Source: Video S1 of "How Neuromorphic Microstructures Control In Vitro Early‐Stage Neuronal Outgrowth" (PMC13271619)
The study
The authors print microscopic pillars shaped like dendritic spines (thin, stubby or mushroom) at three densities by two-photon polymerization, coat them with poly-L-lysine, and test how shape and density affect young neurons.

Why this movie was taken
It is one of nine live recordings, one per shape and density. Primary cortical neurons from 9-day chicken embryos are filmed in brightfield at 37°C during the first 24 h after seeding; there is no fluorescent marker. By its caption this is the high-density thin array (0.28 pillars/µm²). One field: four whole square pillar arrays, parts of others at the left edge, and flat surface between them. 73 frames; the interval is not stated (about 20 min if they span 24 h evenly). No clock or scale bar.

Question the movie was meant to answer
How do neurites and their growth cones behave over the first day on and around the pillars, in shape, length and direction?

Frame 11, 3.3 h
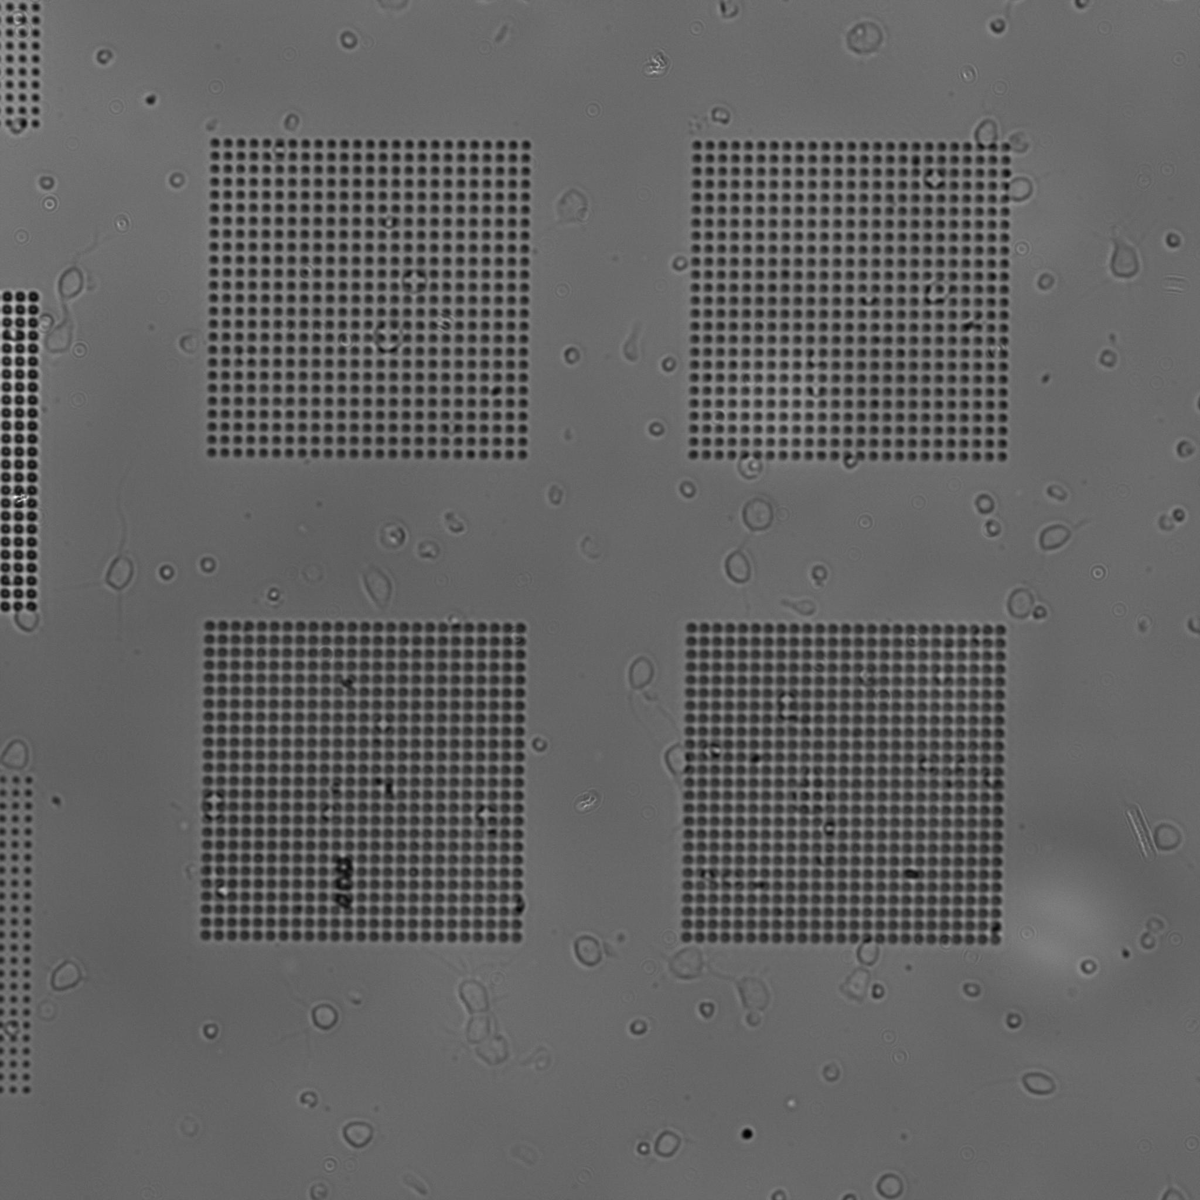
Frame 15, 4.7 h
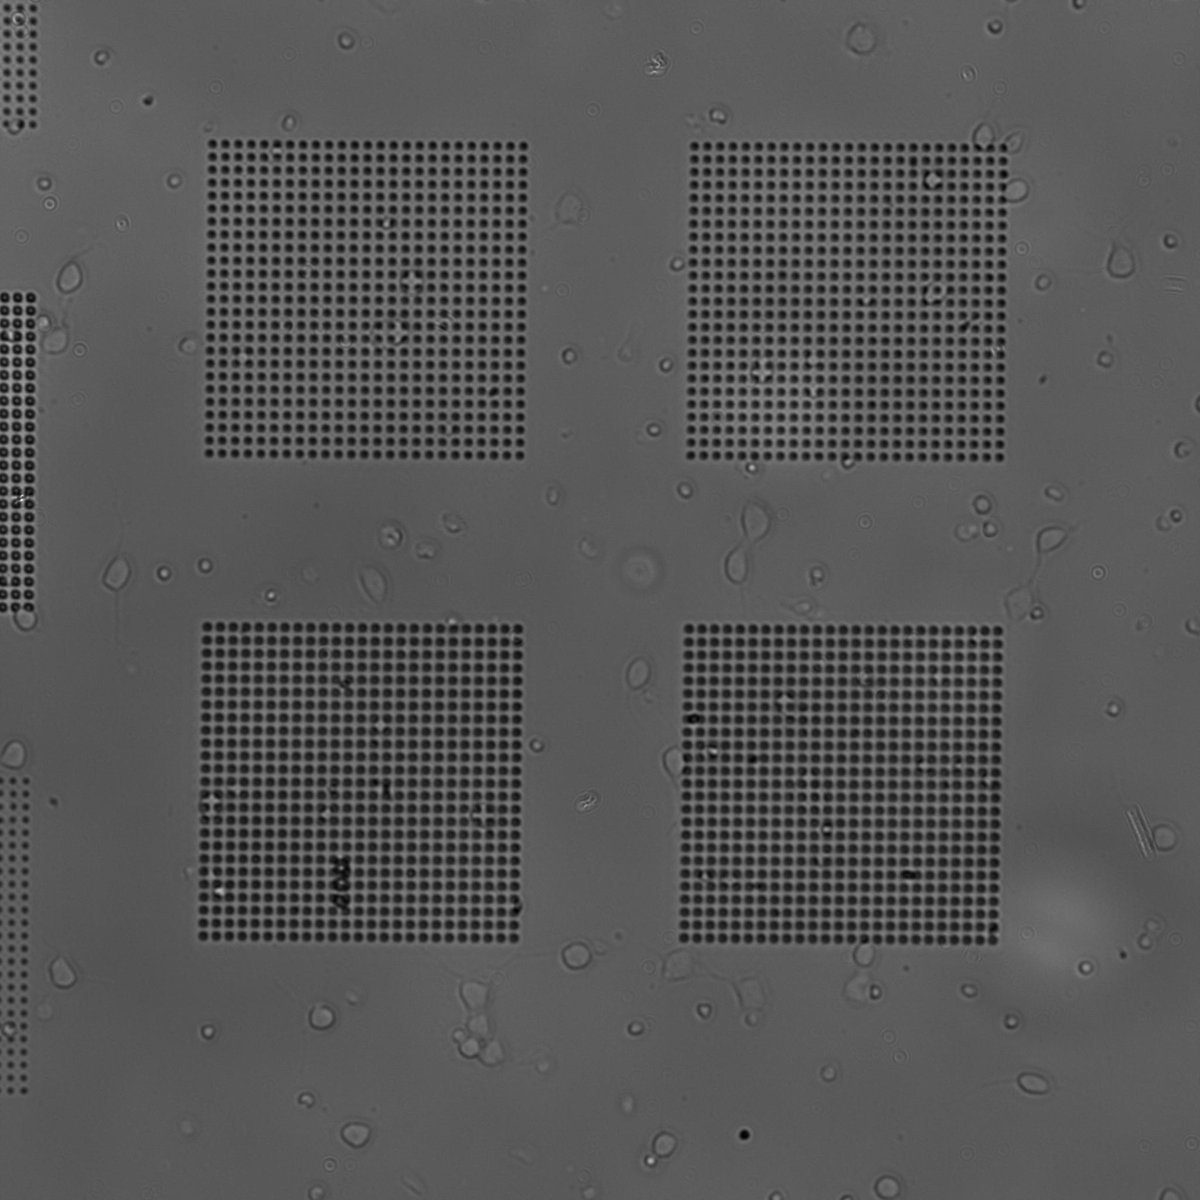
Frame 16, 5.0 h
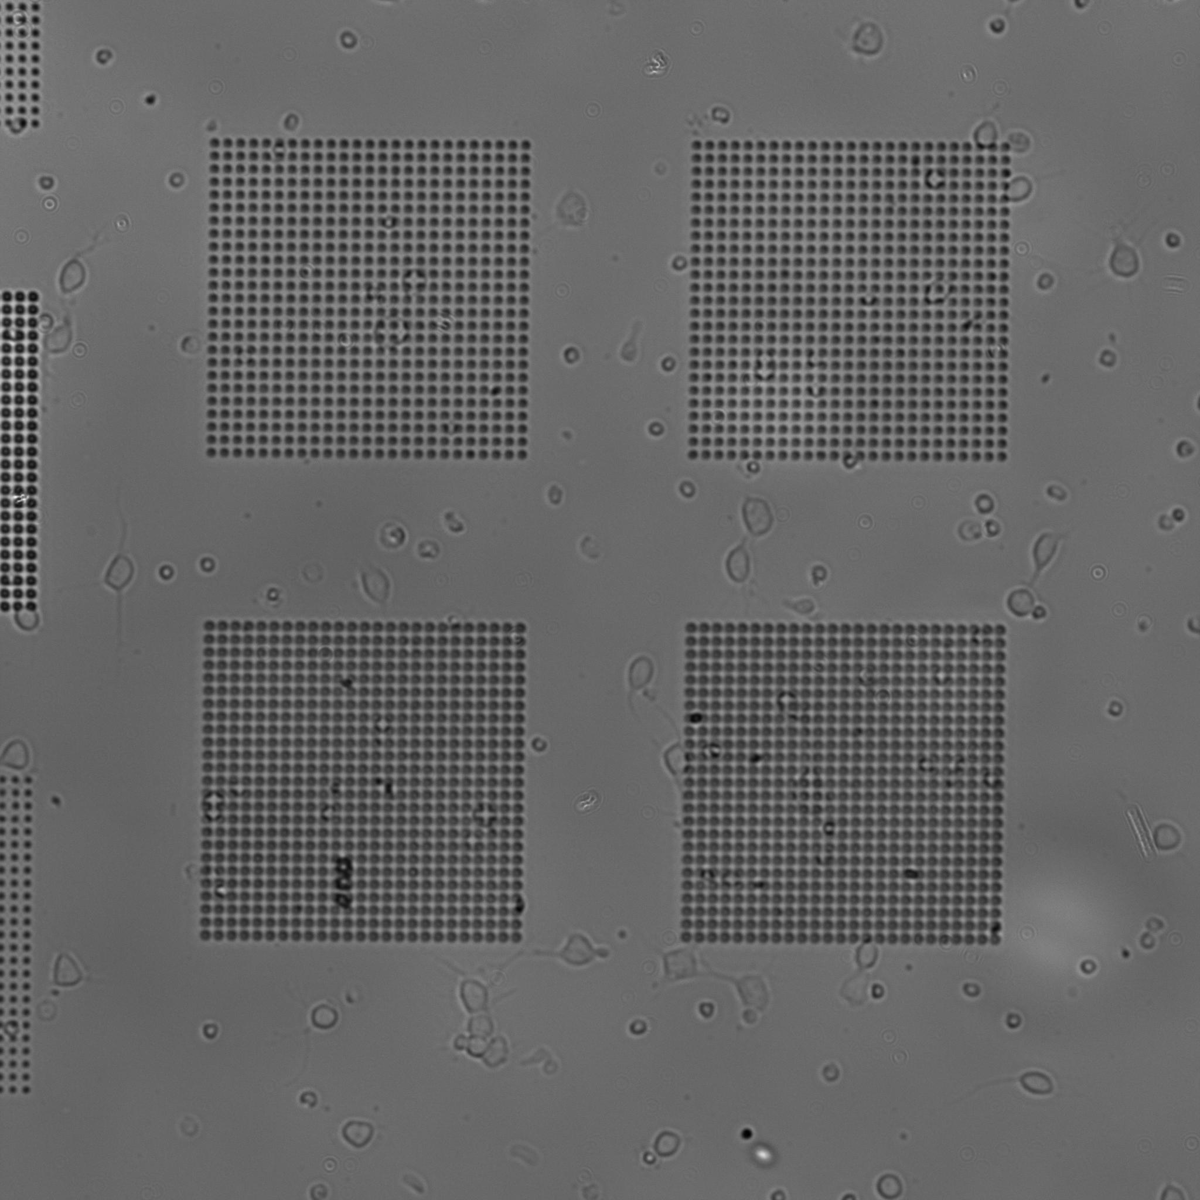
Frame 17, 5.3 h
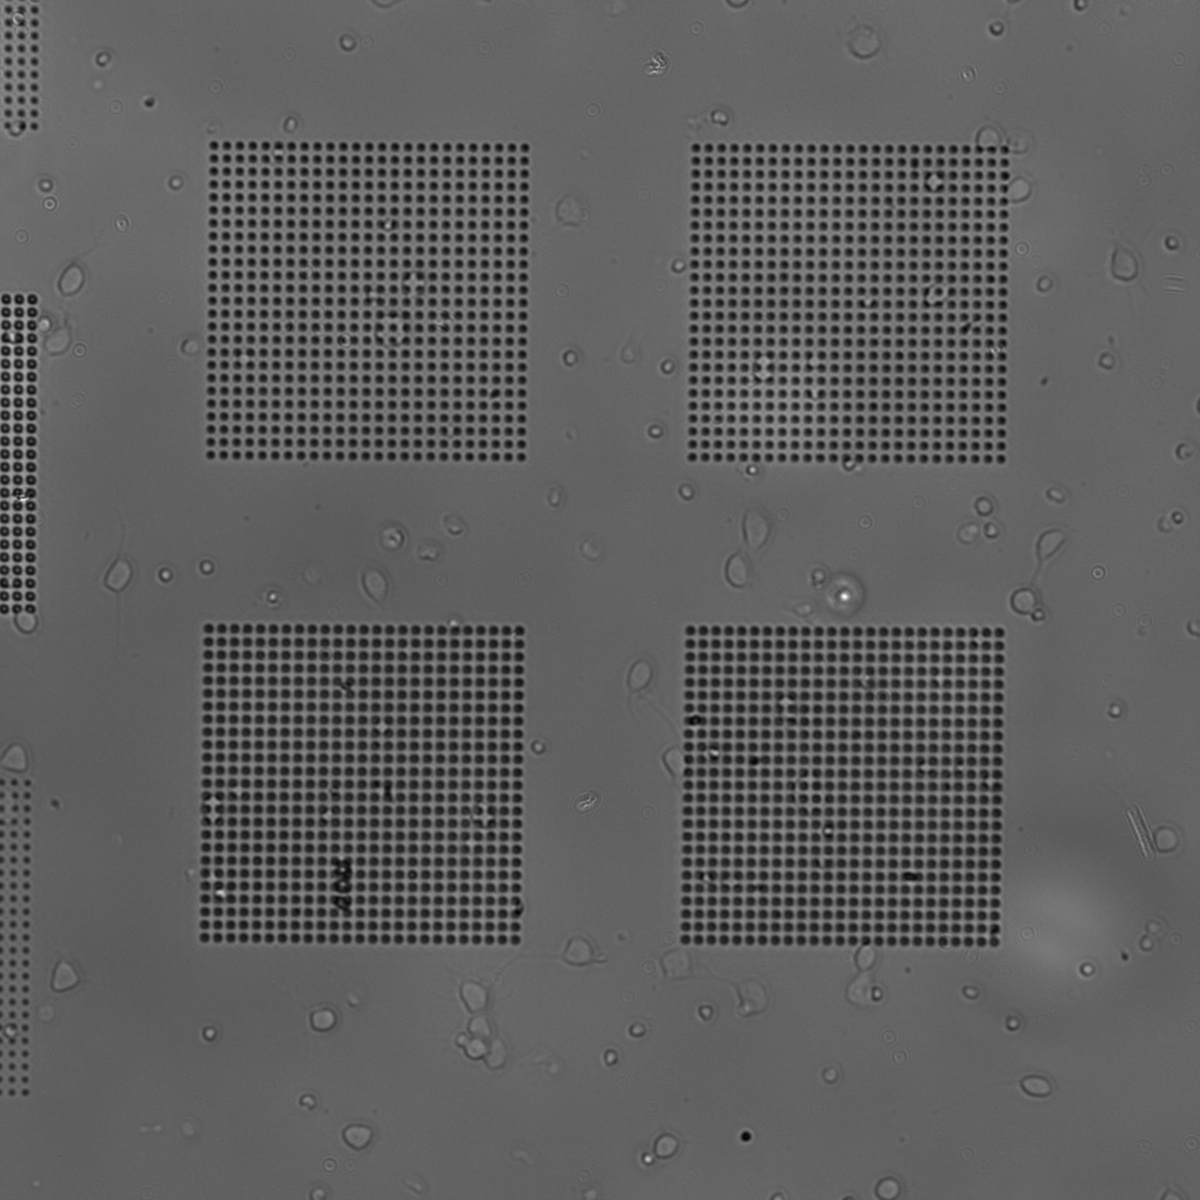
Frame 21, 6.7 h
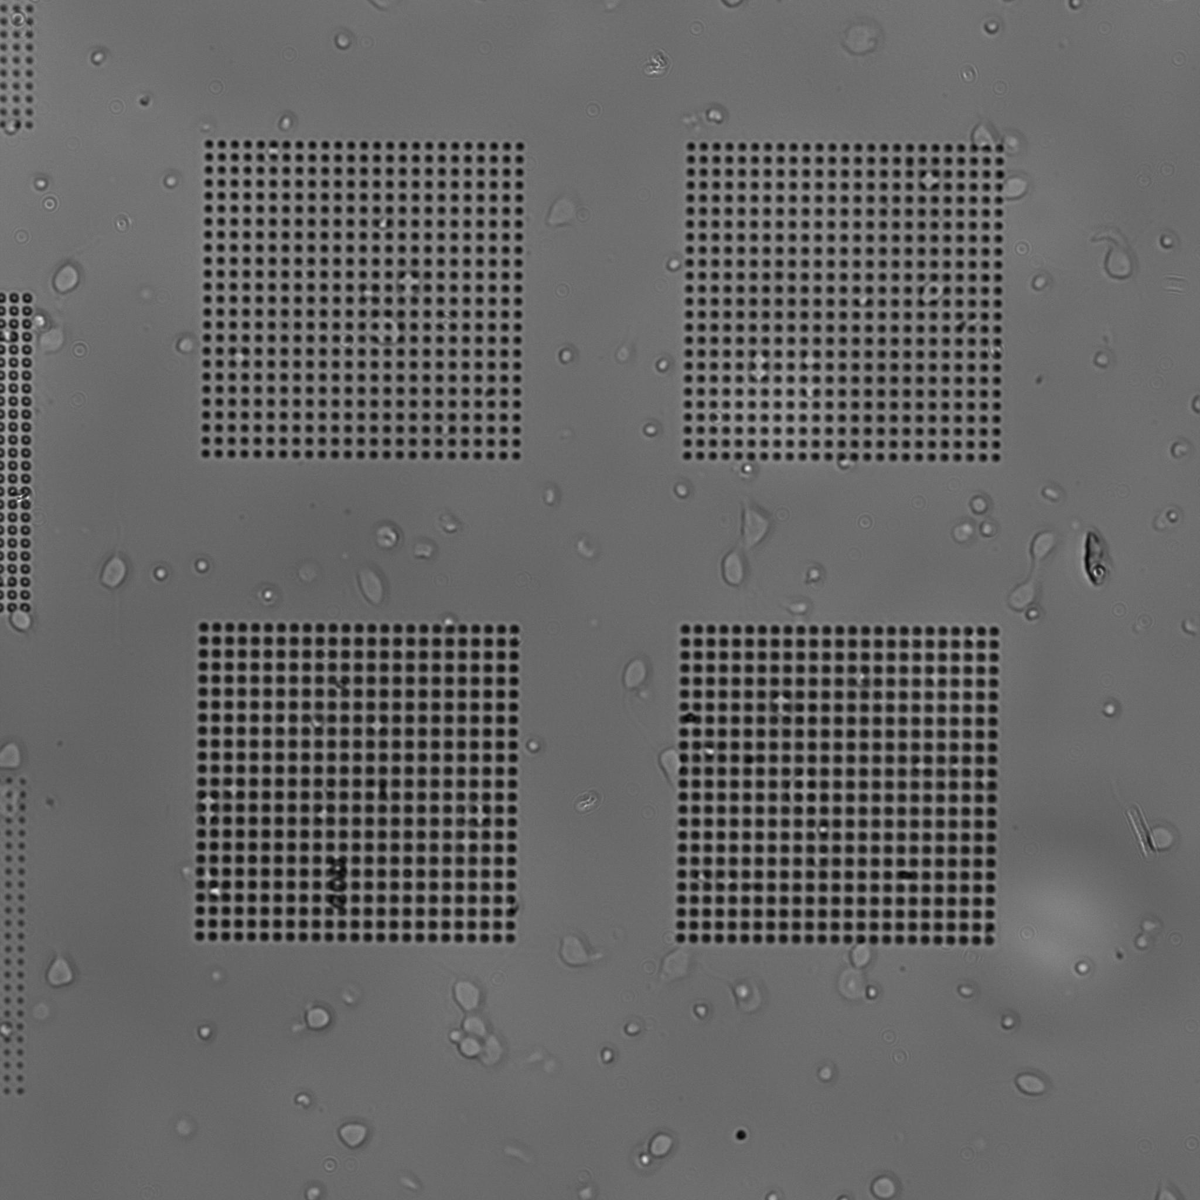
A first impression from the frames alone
A neurite keeps to one column gap for hours, then widens until the posts scallop it. Seen: a thin process runs up one gap between columns from about 2.0 h and is still there at 12.7 h. It fills the gap with scalloped edges by about 14.0 h, and the smaller soma lets go by about 18 h. Known: microtubule and cytoplasm entry thickens neurites. Inference: the posts may set both the route and the maximum calibre of the shaft, with a long delay between path choice and filling. This is more than alignment. The widening could instead be the soma moving into its own process.

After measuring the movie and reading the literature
One neurite between pillars widened hours later
One of four thin nerve-cell processes followed between rows of microscopic pillars widened along its length, in about an hour after eleven hours of staying thin; why it did so is untested, and the other three stayed thin, so the pillars alone do not explain it.

The limits come first: there is no membrane, tubulin or nuclear label, no depth and only one gap width, so neither the cause of the widening nor a limit set by the posts can be tested here.

The event itself is real. By eye the process is nearly lost among the pillars, so I subtracted the repeating pattern. A thin thread rises from the larger cell at frame 7 (2.0 h) and stands out from eight empty gaps. It follows one gap for about 12 µm, then bends to the smaller cell. It stays thin for about eleven hours. At frames 41-43 its bright borders move from about 4 to 5.3 µm apart and two dark edges resolve. Lattice contrast drifts slowly with no step, and empty gaps do not change. The link to the smaller cell breaks at frames 52-53. A scalloped edge is clearest just after, about 3 µm level with posts and 4 µm between them, but the outer halos do not show it (5.65 versus 5.78 µm), so the shape is less certain than the widening.

How general is it? I followed four thin processes in gaps: this one, one in the upper right array and two in the high-density mushroom movie. Only this one widened along its length. One mushroom-array process stayed thin for most of a day and thickened only at its base. The upper right one was visible for only about four hours. So 1 of 4 filled its gap. All four followed a gap for part of their length, by eye, which agrees with the paper's account of guidance and its micrographs.

Do posts set the thickness? Not shown. The edges lie near post centres and the true gap width is unsure. On flat surface in the same movie, a neurite strengthened about two hours after reaching a cell cluster, but in contrast and hardly in width, so it does not show that flat neurites widen in the same way. The two events fall close in time, and a shared cause is possible.

The cell body stayed put, which argues against it moving into the process, but its measured area was noisy, and in the mushroom movie a cell body did move up its neurite on flat surface. Detachment came after the main widening, so it was not the trigger.

The nearest known result is shaft widening by actin waves in young neurons. That is transient; this lasted at least ten hours. I commit to an ordinary filling-out of one neurite, at about even odds, and rate the interest as low.

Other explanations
1. Sheet-like spreading (lamella or a lasting actin wave) anchored by coated posts, 20%. For: edges near post centres; projected area 185-218 µm² at frames 31, 39, 41 and 43, then 218-302 at frames 45-73. Against: no ruffling seen; lasts at least 10 h. At 20 min spacing waves could be missed.

2. Cell body partly moving into its process, 12%. For: its area dips from 172-176 to 138-153 µm² at frames 43-51; a tapered cone follows frame 59; in S3 a cell body on flat surface does move up its neurite to the array. Against: here the rear edge does not advance and the area is 180-183 at frames 63, 67 and 73. But it is 135 at frame 71 and scattered 84-179 earlier, so the area test decides little.

3. Release of tension, 5% for the main step: it came about 10 frames before the link broke. It may explain the small second step at frame 53.

4. A second neurite alongside, 8%: the upper cell is in contact; the edges separate together about the gap centre.

5. Focus or subtraction artefact for the main step, 3%; for the scalloping as a true shape, about 25%, because halos do not show it.

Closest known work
Nearest: PMC4805541 (opened, passages on width). Actin waves from the cell body widen the neurite shaft and allow more microtubule polymerization; width and microtubule number correlate. Same: shaft widening along an existing young neurite. Differs: fluctuating and transient, at 1-2 waves per hour; here one change lasting at least 10 h, between posts, with no label.
PMC13271619 (source, opened): neurites between posts, membrane wrapping; no width time course found.
PMC5372798 (opened): neurite width controlled by 2 or 6 µm adhesive stripes. Differs: stripes, not posts.
PMC11497309 (opened): growth cones and bundles narrowing to pass channels. Differs: enclosed channels.
PMC5660205, PMC7105375 (abstracts only): actomyosin and tension regulate axon diameter.
PMC3681759, PMC5180168 (abstracts only): young neurons and neurite alignment on pillars.
Left as new: one persistent late widening between posts, without a cause.

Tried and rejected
Artefact of focus or pattern as the cause of the step: unlikely by checks. No thin stage: rejected by lattice subtraction, though raw crops barely show it. Tension release as cause: wrong order. Repetition in S3: my first reading of raw crops suggested a match; lattice subtraction showed a thin shaft with only a thick base, so I withdrew it. The flat neurite as a control for widening: withdrawn, since its spacing hardly changes. Soma-area bookkeeping: too noisy. The lattice median failed in the bottom four rows, which later work left out.

